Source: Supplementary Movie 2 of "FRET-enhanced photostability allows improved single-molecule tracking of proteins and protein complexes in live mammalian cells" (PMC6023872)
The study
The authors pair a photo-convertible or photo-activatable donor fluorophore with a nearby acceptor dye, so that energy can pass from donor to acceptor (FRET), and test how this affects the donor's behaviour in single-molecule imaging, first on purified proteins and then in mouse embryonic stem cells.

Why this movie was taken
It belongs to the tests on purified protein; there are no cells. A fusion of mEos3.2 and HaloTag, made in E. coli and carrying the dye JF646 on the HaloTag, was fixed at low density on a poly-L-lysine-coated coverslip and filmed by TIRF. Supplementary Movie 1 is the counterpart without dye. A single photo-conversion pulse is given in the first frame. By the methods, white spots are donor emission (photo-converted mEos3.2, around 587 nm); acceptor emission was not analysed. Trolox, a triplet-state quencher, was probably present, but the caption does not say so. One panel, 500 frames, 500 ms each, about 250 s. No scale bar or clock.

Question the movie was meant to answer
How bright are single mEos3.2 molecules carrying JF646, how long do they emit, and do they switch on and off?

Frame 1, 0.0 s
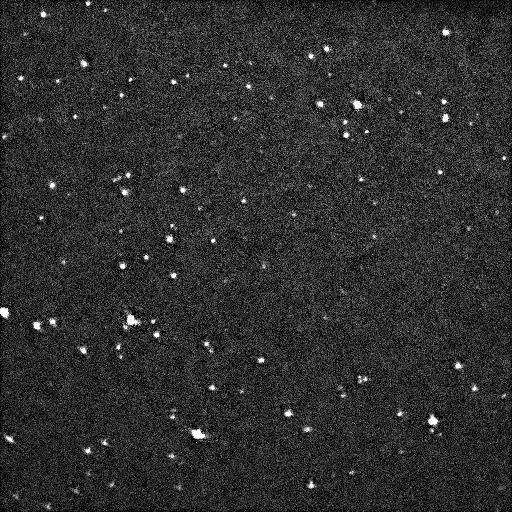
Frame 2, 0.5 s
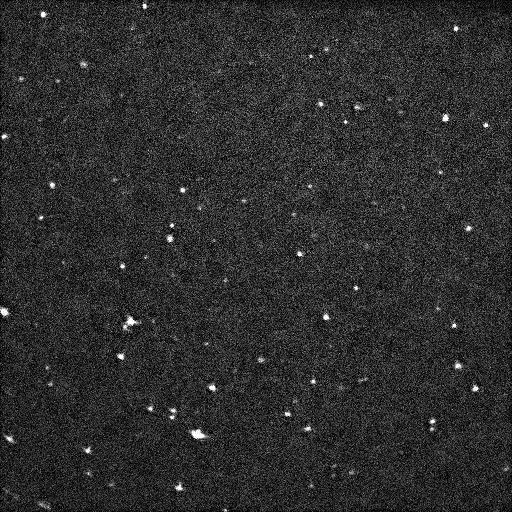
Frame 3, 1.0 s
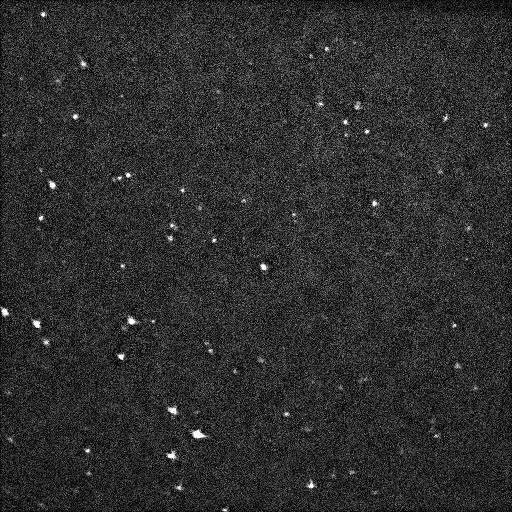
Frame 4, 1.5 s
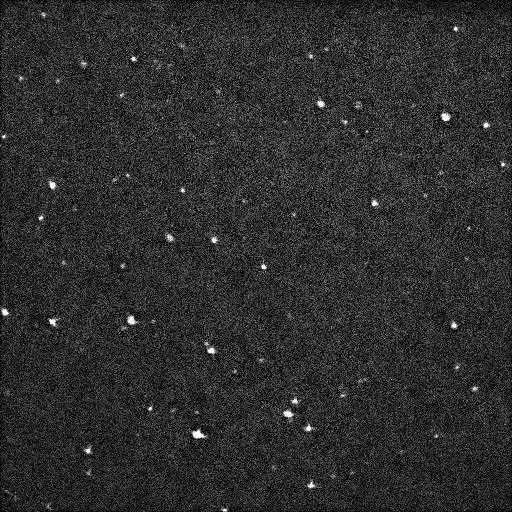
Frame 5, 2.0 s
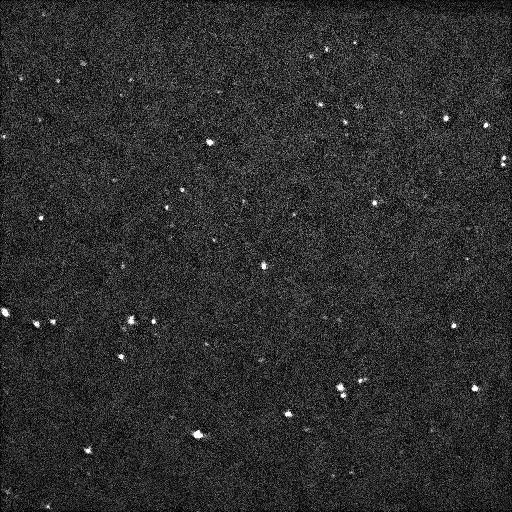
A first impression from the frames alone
Long-lived sites start as bright as the others and settle to dimness over 10–20 s. Seen, with site statistics from my notes: persistent sites did not begin dimmer than those that vanished, and about four fifths shone brightly in the first 10 s. Inference: this does not fit a donor steadily quenched from the start. Something may change after the pulse. JF646 could be put into a dark state by the violet pulse and recover. The readout light could alter the dye, for example into a shorter-wavelength photoproduct that emits weakly in the donor channel. Or several emitters per site could be lost until one protected emitter remains. These make different predictions and none is explained by the background.

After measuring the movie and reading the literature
Most long-lived spots start bright, then dim
In the dye-labelled sample most long-lasting spots do start bright and end dim (37 of 50 in one selection, 48 of 55 in another), but they get there by irregular bursts rather than one shared slow change, and the movie cannot say whether the lasting dim light is the protected protein or a separate stable emitter beside it.

The cause cannot be decided here: there is no dye-only sample, no frame before the violet pulse and no acceptor channel. What can be counted is this. After two camera or optical dots shared with the no-dye control are removed, 58 sites still glow late in the dye-labelled movie, and none outside those dots in the control at the same threshold. Large early brightness appears at 48 of 55 sites selected soon after the pulse and 37 of 50 selected late. Sites that persist did not start dimmer than those that vanish: 3538 against 2199, or 2920 against 2097 above the floor, with the caution that most bright spots saturate the display. This part of the first reader's observation holds.

The 10-20 s 'settling' does not hold as one process. Traces burst, blink and drop, with site times from zero to 48 s. Beneath them is a dim floor that outlasts the movie: 47 of 54 floor sites remain at the end.

The reader is right that a donor steadily quenched from its first frame does not describe most sites. Only one of 50, or one of 55, has the floor at the outset with no frame-1 excess. I first counted more and withdraw that. Of nine sites that switch on later, however, five are dim from their first emission and four begin bright, so both kinds exist.

The account I slightly prefer is additive: fading mEos3.2 light, often from several molecules, above a separate stable emitter. Early signal never drops below the floor for two frames running at 25 tested sites, floor-subtracted brightness matches sites without a floor, and the floor is far more stable than its dimness would predict for simple quenching (inference). Against it, the level between bursts is 1.24 times the late floor, the bright light fades more slowly than in the control, four late sites go from nothing to bright to dim, and the correlation of floor with early brightness is lost at unsaturated sites. True energy-transfer switching and loss of several donors per site remain open.

The paper shows floor-and-spike traces and explains them by acceptor dark states (Supplementary Figure 3), and plots a band of dim, long-lived molecules (Figure 2d). It does not describe the early bright phase in what I read. Blue-conversion of silicon rhodamine and mistaken mEos3.2 signals from another dye are known (PMC8246296). What is left as new is small: a measured early bright phase and a stable floor in one movie, whose source needs a dye-only control.

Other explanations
1. Single-molecule FRET switching (30%): bright = acceptor dark, dim = acceptor active. For: authors' reading of spikes (Supp. Fig. 3); FLIM 28% component of 0.47-0.49 ns; late frames above 5 robust sd 3.28 per floor site v 0.81 no-floor v 0.09 random; a frame-1 excess at most dim sites, as a pulse-induced dark acceptor would give. Against: no shared recovery time; no full off gaps (0/25); floor too stable for simple competition; five of nine late onsets dim from first emission.
2. Several donors bleaching to one protected donor (20%): for: 5.9 v 2.8 bright frames per site in f1-20; offset centroids; giant aggregate at (435,197). Against: last donor would have to be about fivefold dimmer and far more stable than the rest. Cannot be separated from 1 or the additive account without acceptor data.
3. Direct JF646 leak (<5% for single molecules): direct excitation is reported but its band peaks near 665 nm, outside 587/35; near-100% labelling predicts a floor at all sites, but 53 of 89 classified frame-1 sites have none.
4. Fixed pattern: true for exactly two late sites; the other 48 of 50 isolated-set sites have no control signal >300 at the same pixels or are outside those two. Drift or focus: at most 0.3 px.

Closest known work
PMC6023872 (opened, source): same floor-and-spike traces, read as FRET switching; no early bright phase or additive test.
PMC8246296 (opened, passages): nearest for the separate-emitter idea. Far-red dyes including SiR blue-convert, are often dark until violet light, and A647 products are mistaken for mEos3.2 under 561 nm and 595/50. Differs: 642 nm conversion, cells, SiR not JF646, no FRET pair.
PMC11543600 (opened, passages): photoblued products are dimmer but matter for isolated molecules. Differs: confocal/STED.
PMC10643137 (opened, passages): later work citing the source; no test of the floor in passages returned.
Left as new: only the early bright phase and the measured stable floor in this movie; mechanism not new and not shown.

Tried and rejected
My first argument, that 18/52 or 9/57 sites are dim from the first frame: rejected on recheck, since two are fixed pattern, several were still absent at the start, and nearly all the rest have a frame-1 excess. A shared 10-20 s relaxation. Illumination as cause. Drift or fixed pattern as general cause. A fixed spike threshold (13 v 0.8) favours bright floors; the relative threshold gives 3.28 v 0.81. Lower-quartile floor in f1-5 (2.67 x late) is contaminated by bright frames and cannot test constancy. Cell movies too sparse. Two scripts stopped on coding errors and were rerun (38, 39).

